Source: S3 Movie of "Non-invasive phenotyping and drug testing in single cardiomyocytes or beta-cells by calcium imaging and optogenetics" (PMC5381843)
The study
The authors use one adenovirus to put both a light-gated channel (ChETA-TC, intended to depolarise the cell) and a red calcium indicator (R-GECO) into single excitable cells, and test whether cells can be controlled and phenotyped with light alone.

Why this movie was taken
It belongs to the proof-of-concept part in pancreatic beta-cells. Cultured INS-1 cells (rat insulinoma line) were imaged live 2 days after infection. Cells marked with a white asterisk, towards the upper left, were targeted with 405 nm laser pulses at 0.1 Hz (one every 10 s); unmarked cells were not targeted. Single panel: R-GECO red emission (brighter when calcium rises), a grey-scale image shown in pseudo-colour, apparently dark/grey for low through red and orange to yellow-white for high. Acquisition is stated as 10 Hz, playback 50 frames per second; the printed clock (h:min:s.ms) runs from 0 to about 65 s, which over 391 frames is nearer 6 per second. No scale bar in the frames; glucose level and any drug are not stated for this movie.

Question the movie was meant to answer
How does calcium behave over time in the light-targeted cells, and how does this compare with the untargeted cells in the same field?

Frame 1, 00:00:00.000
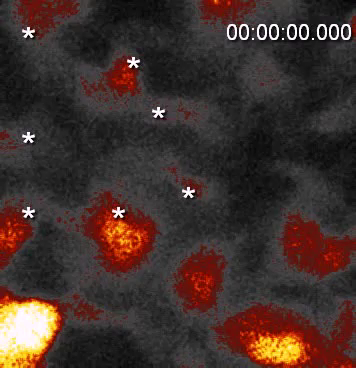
These INS-1 cells are insulin-secreting beta-cells whose calcium normally follows membrane voltage. When glucose metabolism raises ATP, KATP channels close, the membrane depolarises, voltage-gated (mainly L-type) calcium channels open, and the calcium that enters triggers insulin granule exocytosis. ChETA-TC is meant to bypass the metabolic steps: light opens this cation channel, inward current depolarises the cell, and the cell's own calcium channels should do most of the rest. R-GECO reports the resulting cytosolic calcium. The test is whether 405 nm pulses every 10 s impose that rhythm on the asterisked cells, while their neighbours show whatever activity arises spontaneously or spreads through contacts, as gap junctions allow in other beta-cell preparations.

At time zero the cells differ widely. Several targeted cells are barely above background and others are moderately bright, while the brightest, an untargeted cell at the lower left, is near the top of the scale. Because R-GECO brightness depends on both indicator expression and calcium, and adenoviral dose varies between cells, one frame cannot say whether that cell is calcium-loaded or just expresses more sensor. Each cell must be judged against its own baseline, bearing in mind that violet-blue light can itself briefly brighten R-GECO without calcium.

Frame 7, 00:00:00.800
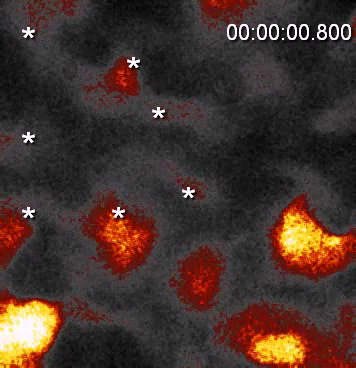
An untargeted cell at the right has fired spontaneously. Its R-GECO signal stays at baseline until clock 0.6 s, then jumps close to the top of the scale by 0.8 s. So fast a rise, in a cell whose brightness had been steady, points to a real calcium influx. The likely cause is an action potential or the start of a burst opening voltage-gated calcium channels over much of the membrane at once. Release from internal stores could add to it, but a slow wave crossing the cell is not seen. The rise fills the left lobe of the crescent and a band along its concave side, while the lower right lobe gains little, so the crescent may be two cells of which one has fired.

Most nearby untargeted cells do not follow, so no spread is visible yet. The lower-right cell does rise and subside, but it peaks near 0.3 s, before the crescent fires, so its event is its own. The asterisked cells show no clear rise, and the uppermost-left one dims slightly, perhaps from calcium recovery or sensor bleaching. Stray stimulation light is therefore an unlikely trigger, and these cultures have a spontaneous rhythm against which pacing must be judged.

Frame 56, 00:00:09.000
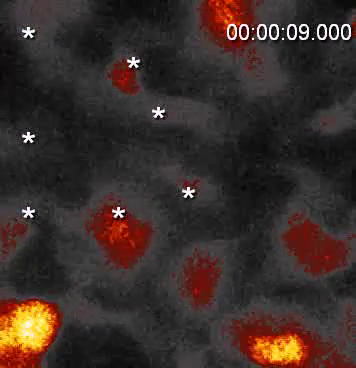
The untargeted INS-1 cells show two kinds of spontaneous activity. The lower-right cell oscillates throughout, refilling with calcium roughly every 1.3 s before clearance finishes, and the lower-left cell carries smaller ripples about every 2 s; both fit repetitive spiking. Others fire isolated events, each on its own schedule. The crescent's first transient falls most of the way by 2.1 s and is near resting level by 3.5 s, as calcium channels close and SERCA and plasma-membrane pumps and exchangers clear the load; the sensor's own off-rate adds to the apparent decay. The crescent fires again, weakly, near 8 s. The right-edge cell peaks near 5.7 s and is almost recovered by 7.6 s. The cell at the top edge brightens from about 8 s and stays raised to 9.0 s, probably through repeated spikes or a burst. A fainter region just below it brightens too, perhaps a process or a coupled neighbour.

The asterisked cells show no large transient, so no pulse response is evident yet; only the large central one ripples slightly, about every 2 s. Most cells also dim gradually, and this shared drift favours R-GECO bleaching over calcium recovery.

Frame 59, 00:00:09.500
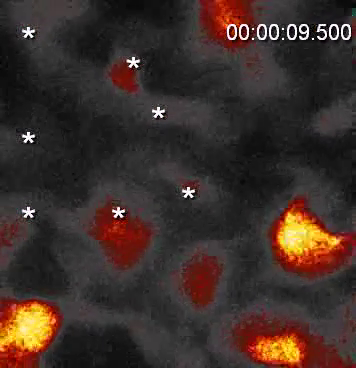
The untargeted crescent cell fires again, strongly, less than 2 s after its small transient near 8 s, so its membrane has quickly recovered enough excitability to open its calcium channels. R-GECO is at rest at 9.1 s, slightly raised at 9.3 s, and close to the top of the scale by 9.5 s. A small foot before a steep rise would fit slow depolarisation reaching spike threshold, though an action potential starting late in one frame's exposure would look much the same. The earlier, smaller event probably admitted less calcium, perhaps from a single spike rather than a burst. The signal is strongest in the left lobe and along the concave side and much weaker in the lower right lobe, which may reflect cell thickness and sensor distribution, or a second cell that is not firing.

The asterisked cells show no transient, so an intrinsic drive is more likely than pacing. The neighbours do not follow, again giving no sign of effective coupling. The top-edge cell is easing slightly from its sustained rise, as clearance begins to outpace entry.

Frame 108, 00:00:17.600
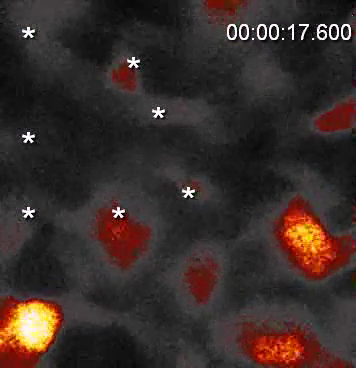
The untargeted INS-1 cells keep their own rhythms, and activity now passes through a group at the right. The crescent, after a repeat spike near 10.3 s and a smaller one at 12.0 s, becomes active again in a sequence. Its right lobe fires first, near 15.3 s; the hooked region above brightens by about 15.8 s, the right-edge cell by about 16.2 s, and the left lobe surges only at 16.5 s. So the crescent is probably two cells with the hook a third. The order over more than a second would fit slow spread through weak coupling or a secreted signal, though chance remains, because the right-edge cell also fired strongly at 13.8 s without the others. The left lobe holds its calcium to 17.6 s, perhaps through repeated spikes.

The upper-right and top-edge cells fire within about 0.2 s of each other near 14.1 s, another possible coupled pair. The lower-right cell keeps oscillating until about 17 s, then begins to fall, and the lower-left cell's ripples add to its slow dimming.

The asterisked cells show no clear transient. A pulse due near 10 s would have left them silent while the field around them was active.

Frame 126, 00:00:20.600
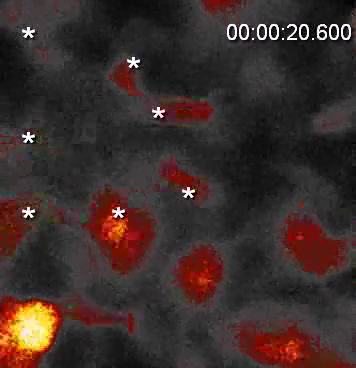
The targeted INS-1 cells respond together for the first time. At 20.1 s they are still at baseline. By 20.6 s R-GECO has risen in nearly all of them, most strongly in the large central cell and only faintly in the upper-left and mid-left ones. This synchrony contrasts with the scattered spontaneous firing and fits a light pulse opening ChETA-TC, depolarising the cells and letting calcium in through voltage-gated channels. Unequal amplitudes probably reflect differing channel and sensor expression. Direct brightening of R-GECO by 405 nm light could look the same at onset, so the decay matters.

A thin process beside the lower-left cell also brightens, perhaps through scattered light or contact with a targeted cell. The untargeted lower-central cell fired earlier, between 19.1 and 19.6 s, and is already recovering, so this pulse did not trigger it. The crescent and right-edge cells have returned toward rest.

The earlier flat traces may mean that stimulation had not begun, rather than that pulses failed.

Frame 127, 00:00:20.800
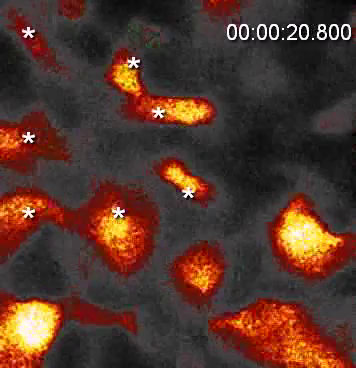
The light-evoked response strengthens in the targeted INS-1 cells and now extends to untargeted ones. R-GECO climbs in every asterisked cell, consistent with ChETA-TC current bringing them to threshold and voltage-gated channels admitting calcium. Even the weakly expressing upper-left cell brightens along its slender body.

The untargeted crescent cell goes from rest to near the top of the scale, the lower-right cells brighten strongly, and the lower-central cell rises again on top of its earlier, independent load. One could fire by chance, but several almost together suggest a common trigger. Because the virus delivers both proteins, stray light could depolarise untargeted cells; electrical coupling is also possible, though the crescent cell touches no targeted cell visibly. Their onset does not separate these routes, because the targeted bean-shaped cell was also still at rest one frame earlier and rises with them. The right-edge and top-edge cells barely change, which argues against uniform brightening of R-GECO by 405 nm light, but local brightening remains possible until the decay is seen.

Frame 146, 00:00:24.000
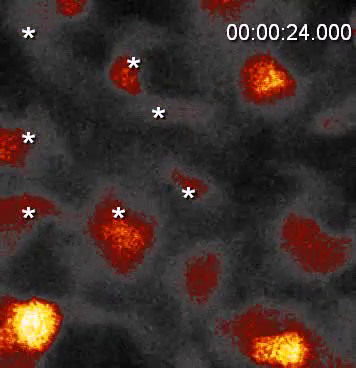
The targeted INS-1 cells now clear their light-evoked calcium, each at its own pace. R-GECO in the upper-left and horizontal rod-shaped cells has lost half its rise by about 21.5 s, while the small central cell keeps brightening until about 21.7 s and the mid-left, bean-shaped and lower-left cells stay near peak for more than a second before falling. By 24.0 s several approach rest, though the mid-left cell is still clearing. Photoactivated R-GECO1 relaxes with half-lives of 0.56 to 0.94 s [PMC3586699], so the sustained courses point to real calcium entry, probably shaped by each cell's spiking and extrusion. The quickest decays could include an optical part.

The untargeted crescent cell dips at 21.3 s and rebounds at 21.7 s before recovering, which suggests a second spike in a short burst.

A small top-edge cell near the upper-left targeted cell starts rising just after the pulse, by 21.0 s, but climbs to a plateau only near 21.6 s, as expected for slow or indirect recruitment. The upper-right cell begins at 21.8 s and climbs in steps to about 24 s, so spontaneous firing is more likely there.

The lower-right "cell" is probably two: its upper part peaks at 21.7 s and recovers, while its lower part brightens separately by 23.5 s.

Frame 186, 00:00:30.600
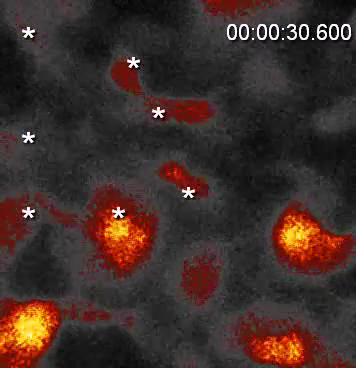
The targeted INS-1 cells answer a second time, about 10 s after the first response, as expected for ChETA-TC driven by the pulses. Between 30.5 and 30.6 s R-GECO rises in the horizontal rod-shaped cell, the small central cell and the lower-left asterisked cell with its process, and faintly in the other two left-hand cells. The upper bean-shaped cell is still at rest. The large central cell had already been climbing since about 26 s, so spontaneous calcium entry adds to its signal. The process beside the untargeted lower-left cell again brightens in step, favouring a link to the pulse.

Untargeted cells are less consistent: the upper-right cell stays at rest and the lower-central one does not fire. The crescent's left cell is bright but was not triggered by this pulse: it began to rise at 30.1 s, peaked at 30.3 s while every targeted cell was still at baseline, and is already declining. It also fired unprompted at about 26 s, just after the right lobe had fired alone near 24.7 s, which again suggests two cells in the crescent, perhaps weakly coupled.

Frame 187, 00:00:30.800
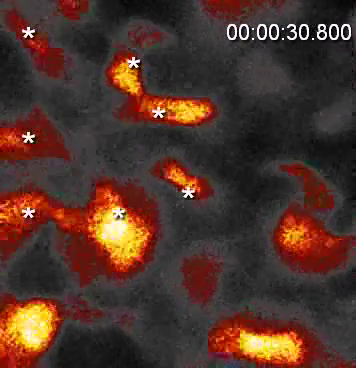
The second pulse now recruits every targeted INS-1 cell. Within 0.2 s R-GECO surges in the upper bean-shaped, horizontal and large central cells, and the dim upper-left and mid-left cells light up across their bodies. The same cells rose in the same order one pulse period earlier, strong evidence of pacing. ChETA-TC current probably brings each cell to threshold, after which its own calcium channels amplify the signal. The bean-shaped cell again starts slightly later than the horizontal one beside it, as a slower approach to threshold would produce; direct brightening of R-GECO by 405 nm light may still contribute.

Untargeted cells diverge. At the lower right the part that surges, toward the lower-central cell, is one that hardly rose with the first pulse, while the upper part that fired then now barely changes, so at least three separately active regions lie there. Small cells near the upper targeted group brighten, consistent with stray light or coupling. The lower-central and upper-right cells stay unchanged. The crescent's left cell keeps dimming from its 30.3 s spike and does not refire, perhaps because it is refractory, while the hooked region above it brightens, so the hook is probably a separate cell.

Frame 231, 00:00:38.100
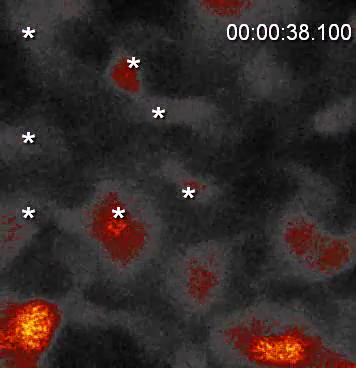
The targeted INS-1 cells clear the second calcium load and then mostly stay quiet until the next pulse. The horizontal cell first gains a second load: its R-GECO dips after 30.8 s and rises higher at 31.3 s, most simply a second spike. With ChETA-TC no longer driven, the membranes probably repolarise, calcium channels close, and pumps and exchangers take over. The small central cell is almost at rest by 32.0 s, whereas after the first pulse it was among the last to peak, so the number of evoked spikes probably varies from pulse to pulse. The bean-shaped, horizontal and mid-left cells are still bright at 32.0 s but fall sharply by 33.3 s, too prolonged for photoactivation of R-GECO1, whose half-life is under 1 s [PMC3586699]. The large central cell recovers more slowly.

The small untargeted cell at the upper-left edge rises just after the pulse and peaks near 31.5 s, repeating its slow rise after the first pulse. Others fire without one. The lower-right cell resumes spiking, near 33.8, 35.5 and 37.3 s, and the right-edge cell fires at 35.3 s. The crescent's right lobe fires at about 36.2 s while the left stays at rest, further support for two cells.

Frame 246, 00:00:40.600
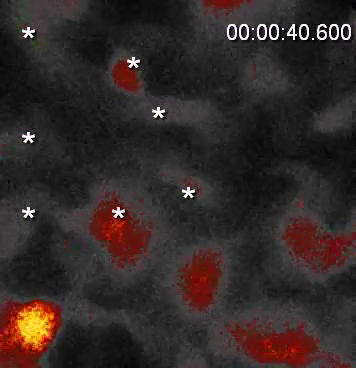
Two untargeted INS-1 cells fire about 2 s before the next pulse is due, while the targeted cells stay near baseline. The lower-central cell and the crescent's left cell are both near rest at 38.1 s and close to the top of the R-GECO scale by 38.5 s, so calcium channels probably opened in a spontaneous spike or burst. A thin process on the lower-central cell, pointing toward the crescent, fills with signal too. It could carry electrical contact, but no junction is visible, and each cell has fired without the other, so chance or weak coupling remains possible.

Their recoveries differ. The crescent is near rest by 39.5 s, whereas the lower-central cell is still very bright at 39.0 s and declines through 40.6 s, perhaps after more spikes or with slower extrusion. The lower-right cell keeps clearing its calcium, and the lower-left cell adds two more ripples, near 38.5 and 40.0 s.

At 40.6 s, 10 s after the second response began, every targeted cell is still at its resting signal, so the third response has not started.

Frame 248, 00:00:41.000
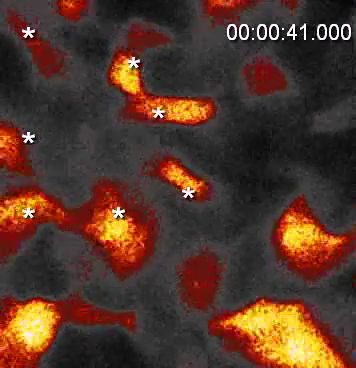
The third pulse recruits every targeted INS-1 cell and keeps the rhythm close to 10 s, the first rise appearing at 40.8 s. The horizontal, small central and large central cells reach high R-GECO signals by 40.8 s, while the bean-shaped and mid-left cells gain most of theirs by 41.0 s. This stagger probably reflects how quickly ChETA-TC current brings each membrane to threshold.

The untargeted crescent surges in the same frame as the targeted cells, as it did at the first pulse, and both main parts of the lower-right group join. The crescent's firing just before the second pulse was its own, but two coincidences this tight make chance less likely, so the pulse probably triggers it; stray light or coupling could explain that. In the lower-right group the lower part leads and the upper part follows within 0.2 s, which suggests coupling but also fits separate delays. The upper-right and top-edge cells rise together, as they did near 14 s.

The lower-central cell stays flat, perhaps refractory after its 38.5 s firing, though it also missed the second pulse. The right-edge cell is silent as well. The process beside the lower-left cell already fades by 41.0 s, so direct 405 nm brightening of R-GECO may contribute there.

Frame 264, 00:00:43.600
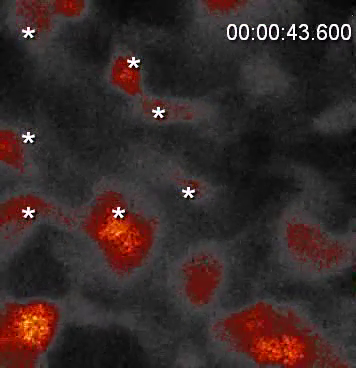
The third response now splits into fast and slow recoveries, as each INS-1 cell handles its own calcium load. The bean-shaped, horizontal and lower-left targeted cells still have strong R-GECO signal at 41.8 s, then fall steeply. The horizontal one dips by 41.3 s and rises higher at 41.5 s, as after the second pulse, so it probably spiked twice. Calcium entry probably continued until repolarisation let pumps and exchangers win. The small central targeted cell is already well down by 41.5 s, and the large central cell again recovers slowly. The process beside the lower-left cell and the upper-right cell dim within about a second, fitting little calcium entry or brief 405 nm brightening.

The lower-right group fires again: the upper part, which had eased, rises again to a peak at 41.8 s as the lower falls, then the lower rebrightens near 43.0 s. This independence supports separate cells, at most weakly coupled.

The small upper-left edge cell climbs from 41.0 s to a peak at 41.8 s, repeating its slow rise after the first two pulses, so a delayed pulse response gains support. A patch beside it appears only at 43.6 s, probably a neighbour firing spontaneously.

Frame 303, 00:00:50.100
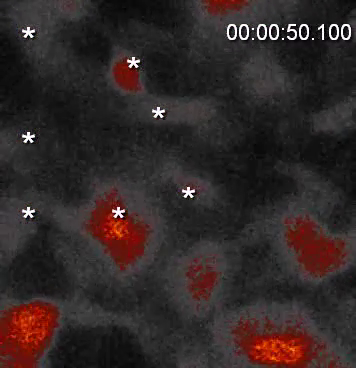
Most targeted INS-1 cells finish clearing the third load and stay quiet between pulses. The left-hand and horizontal cells are near rest by 45.8 s. The large central cell instead ripples as it recovers, with small rises near 44.5 and 48.7 s that probably reflect its own spiking. None responds by 50.1 s, just before the next pulse is due.

Untargeted cells fire between pulses. The lower-left cell peaks near 45.8 s and the lower-right cell spikes about every 1.5 s. The upper-right and top-edge cells fire together near 46.5 s, as they did near 14 and 41 s, so coupling or a shared input is plausible for this pair. The upper-right cell's strong transient here suggests that its brief brightening with the third pulse involved little calcium entry or was optical.

From about 47.4 s the crescent's two lobes, its hook and the right-edge cell all fire within about 0.3 s. The same group was active near 16 s, then spread over a second or more, so intermittent coupling or a shared secreted signal is possible, though each has also fired alone. The hook is near rest by 49.1 s while the crescent body is still clearing, perhaps because it took in more calcium.

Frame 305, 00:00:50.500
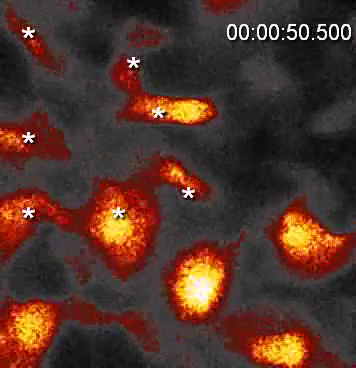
The fourth pulse recruits most targeted INS-1 cells on the rhythm of about 10 s. R-GECO is up in most by 50.3 s; by 50.5 s the mid-left cell has gained most of its signal and the horizontal cell is near the top of the scale. The bean-shaped cell brightens only slightly, about a tenth of its earlier rise, so its ChETA-TC current may be slow to reach threshold or fall short of it.

The untargeted lower-central cell, which missed the last two pulses, now rises as early as the targeted cells and approaches saturation, its process filling toward the crescent. Its response is therefore probabilistic, as expected if weak stray-light current or coupling leaves it near threshold. The crescent surges only about 2 s after its last spike, so the refractoriness I suggested for the lower-central cell after a similar gap is less convincing. At the lower right only the lower part rises; the upper part, strong at the third pulse, hardly changes.

The lower-left cell and its process brighten by 50.3 s but gain no more, which could be partly optical. The upper-right, right-edge and hook cells stay near rest although all fired recently, so recruitment remains selective.

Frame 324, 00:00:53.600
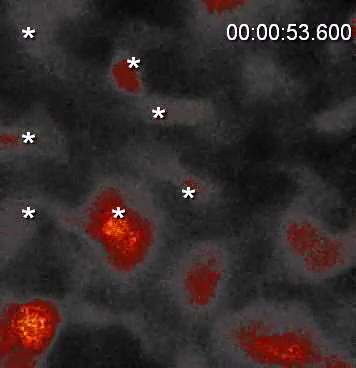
The INS-1 cells clear the fourth calcium load faster than the third, suggesting fewer evoked spikes per cell. The horizontal targeted cell, which had a second rise after the third pulse, now has only one: it is falling at 51.0 s and near rest by 52.1 s, much as after the first pulse. The lower-left targeted cell loses half its rise within about 1 s, against about 2 s last time. The mid-left cell holds its R-GECO signal until about 51.5 s before dropping, and the large central cell again keeps a slowly fading core. Differences in spiking and extrusion remain the likely cause.

The bean-shaped cell never surges this time: its ChETA-TC current probably stayed below threshold, perhaps because the cell was less excitable. The small upper-left edge cell, which rose slowly after each earlier pulse, also stays at rest.

The untargeted crescent and lower-central cells drop to low signal by 51.5 and 52.1 s, consistent with brief firing. The lower-left cell dims, then rebrightens at 51.6 s, probably a spontaneous spike. Its adjoining process, almost dark by 51.0 s, does not follow, so it may be a separate cell, or its pulse signal may be partly optical.

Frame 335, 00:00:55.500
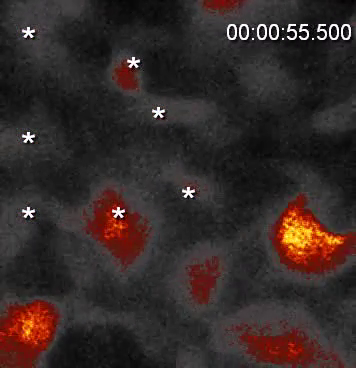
The untargeted crescent fires about midway between pulses, showing again that it has its own drive alongside any light-triggered firing. Its R-GECO signal is at rest through 55.1 s, then nears the top of the scale by 55.5 s, consistent with a spike or burst onset opening calcium channels. No slow foot precedes it. The left cell carries the transient, while the lower right lobe rises far less than in its own events and the hook stays near background, so the neighbours within the crescent are again not recruited.

The lower-left cell gains another calcium load, peaking at 54.0 to 54.3 s, about 2.5 s after its last rise, then declining as clearance overtakes entry. A faint strip between it and the large central cell brightens briefly at the same time. This may be a process or small neighbour, but contact is not resolved.

The targeted cells show no strong new transient: the mid-left and bean-shaped cells dim further, and the large central core continues its slow recovery. Without a pulse, they remain largely quiet.

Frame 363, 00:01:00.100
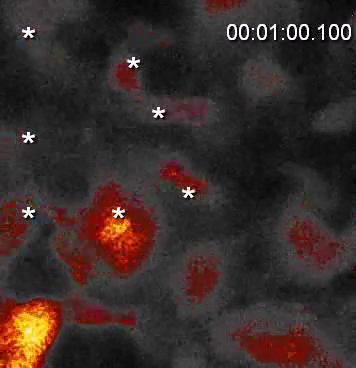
The fifth pulse begins to recruit the targeted INS-1 cells at 60.1 s, keeping the roughly 10 s rhythm. R-GECO rises in the small central and lower-left asterisked cells and across the large central cell, and faintly in the horizontal and mid-left cells, as expected early in a ChETA-TC-driven depolarisation. The bean-shaped cell has not clearly responded, nor has the untargeted crescent, which had cleared its 55.5 s load by about 57 s.

Between pulses, the lower-left cell brightens, dips at 57.0 s and rebrightens by 57.8 s, consistent with repeated spikes that refill its calcium before clearance finishes. Its adjoining process stays dark until the pulse, again suggesting a separate cell or partly optical signal.

A small cell beside the large central one brightens from about 57.4 s and keeps climbing slowly until the pulse, a sustained load unlike the brief spikes elsewhere. The large cell rises only slightly, and more than a second later, so any coupling between them is weak, and the slight rise may be its own. The upper-right cell fires by 59.3 s and is nearly at rest as the pulse arrives, so its event is spontaneous.

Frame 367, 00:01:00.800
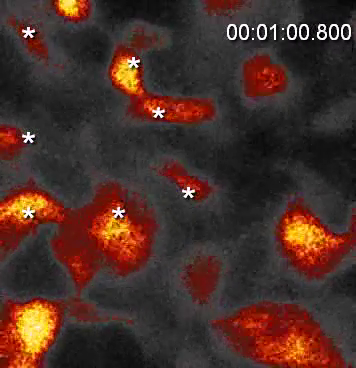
The fifth pulse recruits every targeted INS-1 cell by 60.3 s, including the bean-shaped one. Its failure at the fourth pulse was therefore temporary, as expected if its ChETA-TC current takes it only just to threshold. Recovery already differs between cells. R-GECO in the upper-left, horizontal and small central cells peaks at 60.3 s and falls over the next half second, suggesting one brief calcium entry, perhaps with some direct 405 nm brightening. The bean-shaped cell stays high, while the mid-left and lower-left asterisked cells keep rising, which a brief optical effect would not explain.

The untargeted crescent and lower-right pair surge by 60.3 s, as stray light or coupling could cause, and are falling by 60.8 s. The lower-central cell stays flat, so it again misses a pulse. The small upper-left edge cell climbs gradually to 60.8 s, another delayed rise that strengthens its link to the pulse. The upper-right cell brightens only at 60.8 s, so spontaneous firing remains likely there.

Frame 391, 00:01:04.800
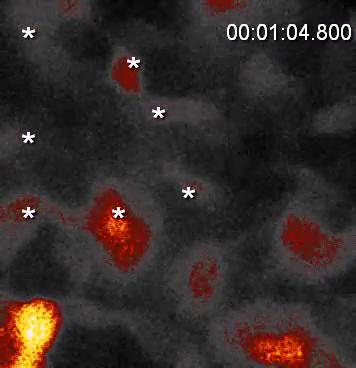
The targeted INS-1 cells clear the fifth calcium load and fall quiet without new light, completing five responses about 10 s apart. R-GECO in the upper-left, horizontal and small central cells drops steeply by 61.5 s. The bean-shaped and lower-left asterisked cells stay bright past 61.5 s, probably through longer spiking or slower extrusion. The large central cell keeps its core signal while the patch between it and the lower-left cell fades by 62.1 s. That patch is the small cell that had been loading with calcium since about 57 s, so its recovery after the pulse is the end of its own slow event rather than part of the large cell's.

The untargeted crescent is near rest at 63.5 s, bright at about 63.8 s and mostly recovered by 64.8 s, a brief spontaneous firing well away from any pulse. The lower-right cell spikes near 62.3 and 64.3 s. The lower-left cell stays near the top of the scale with small ripples, probably through repeated entry, while the upper-right cell's late transient is gone by 62.1 s.

Overall, light imposes a shared rhythm on the targeted cells, while untargeted cells keep irregular rhythms that the pulses recruit only in part, through stray light or coupling not separable here.

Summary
INS-1 beta-cells normally turn depolarisation into calcium entry and insulin release; ChETA-TC is meant to supply the depolarisation by light, and R-GECO reports the calcium. Voltage, channel currents and secretion are not seen here, so those steps are inferred. Until about 20 s the targeted cells show only slow dimming, plus small ripples in the large central one, while untargeted cells are active on separate schedules: the lower-right and lower-left cells oscillate every 1 to 2 s and others fire isolated events. From 20.6 s the targeted cells rise nearly together about every 10 s (near 20.6, 30.6, 40.8, 50.3 and 60.1 s). Probably light-driven current opens voltage-gated calcium channels; once the membrane repolarises, pumps and exchangers clear the load within seconds, at a pace that differs by cell. Between pulses most targeted cells stay quiet, though the large central one climbed unprompted from about 26 s. Untargeted cells keep firing between pulses (38.5, 48.0, 55.5 and 63.8 s), yet some also join the pulses. Resting signal falls in many cells, probably partly through bleaching.

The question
Calcium in targeted cells follows a shared rhythm of about 10 s, with five responses, low signal before them (20.1, 50.1 s), near-synchronous rises (20.8, 30.8, 41.0, 50.5, 60.3 s) and recovery between (38.1, 64.8 s); the one clear failure is the bean-shaped cell at the fourth pulse. Untargeted cells fire irregularly, and recruitment by pulses is graded: the lower part of the lower-right group and the lower-left cell rise at all five, the crescent at four (its spike near 30.3 s preceded the second pulse), the lower-central cell at two, the right-edge cell at none. The movie answers the timing question clearly, but the contrast with untargeted cells only partly. It does not establish mechanism: pulses are not marked, nothing shows whether one was delivered near 10 s, and no cells lacking ChETA-TC are identified. R-GECO1 is photoactivated by 405 nm light and relaxes with half-lives of 0.56 to 0.94 s [PMC3586699]. Sustained responses and second rises (bean-shaped, mid-left, horizontal) therefore argue for calcium, but the quickest, which lose half their rise in under 1 s, could be partly optical; spontaneous transients decay as fast, so speed alone cannot decide.

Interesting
1. Some untargeted cells respond to pulses selectively: the lower-central cell joins at 20.8 and 50.5 s but misses the other three. Stray light on virus-expressed channel, or weak coupling, could bring it near threshold. I am fairly confident of recruitment, not of its route. Test with R-GECO-only neighbours, a gap-junction blocker and light aimed at cell-free areas.

2. The targeted bean-shaped cell tends to start one frame after its horizontal neighbour, never surges at the fourth pulse (50.5 s), and responds again at 60.3 s. This suggests a drive close to spike threshold, with varying excitability. The failure is clear; the cause is a guess. Vary pulse strength while recording voltage.

3. A small untargeted cell at the upper-left edge climbs slowly after four pulses, peaking about 1 to 2 s late (near 22, 31.5, 41.8 and 61.2 s), and stays silent at the fourth, when the bean-shaped cell also failed. A secreted signal such as ATP, slow coupling or weak stray light could explain it. Confidence in the link to the pulse is moderate, in any route low. Test with more pulses, purinergic or gap-junction blockers, and lower cell density.

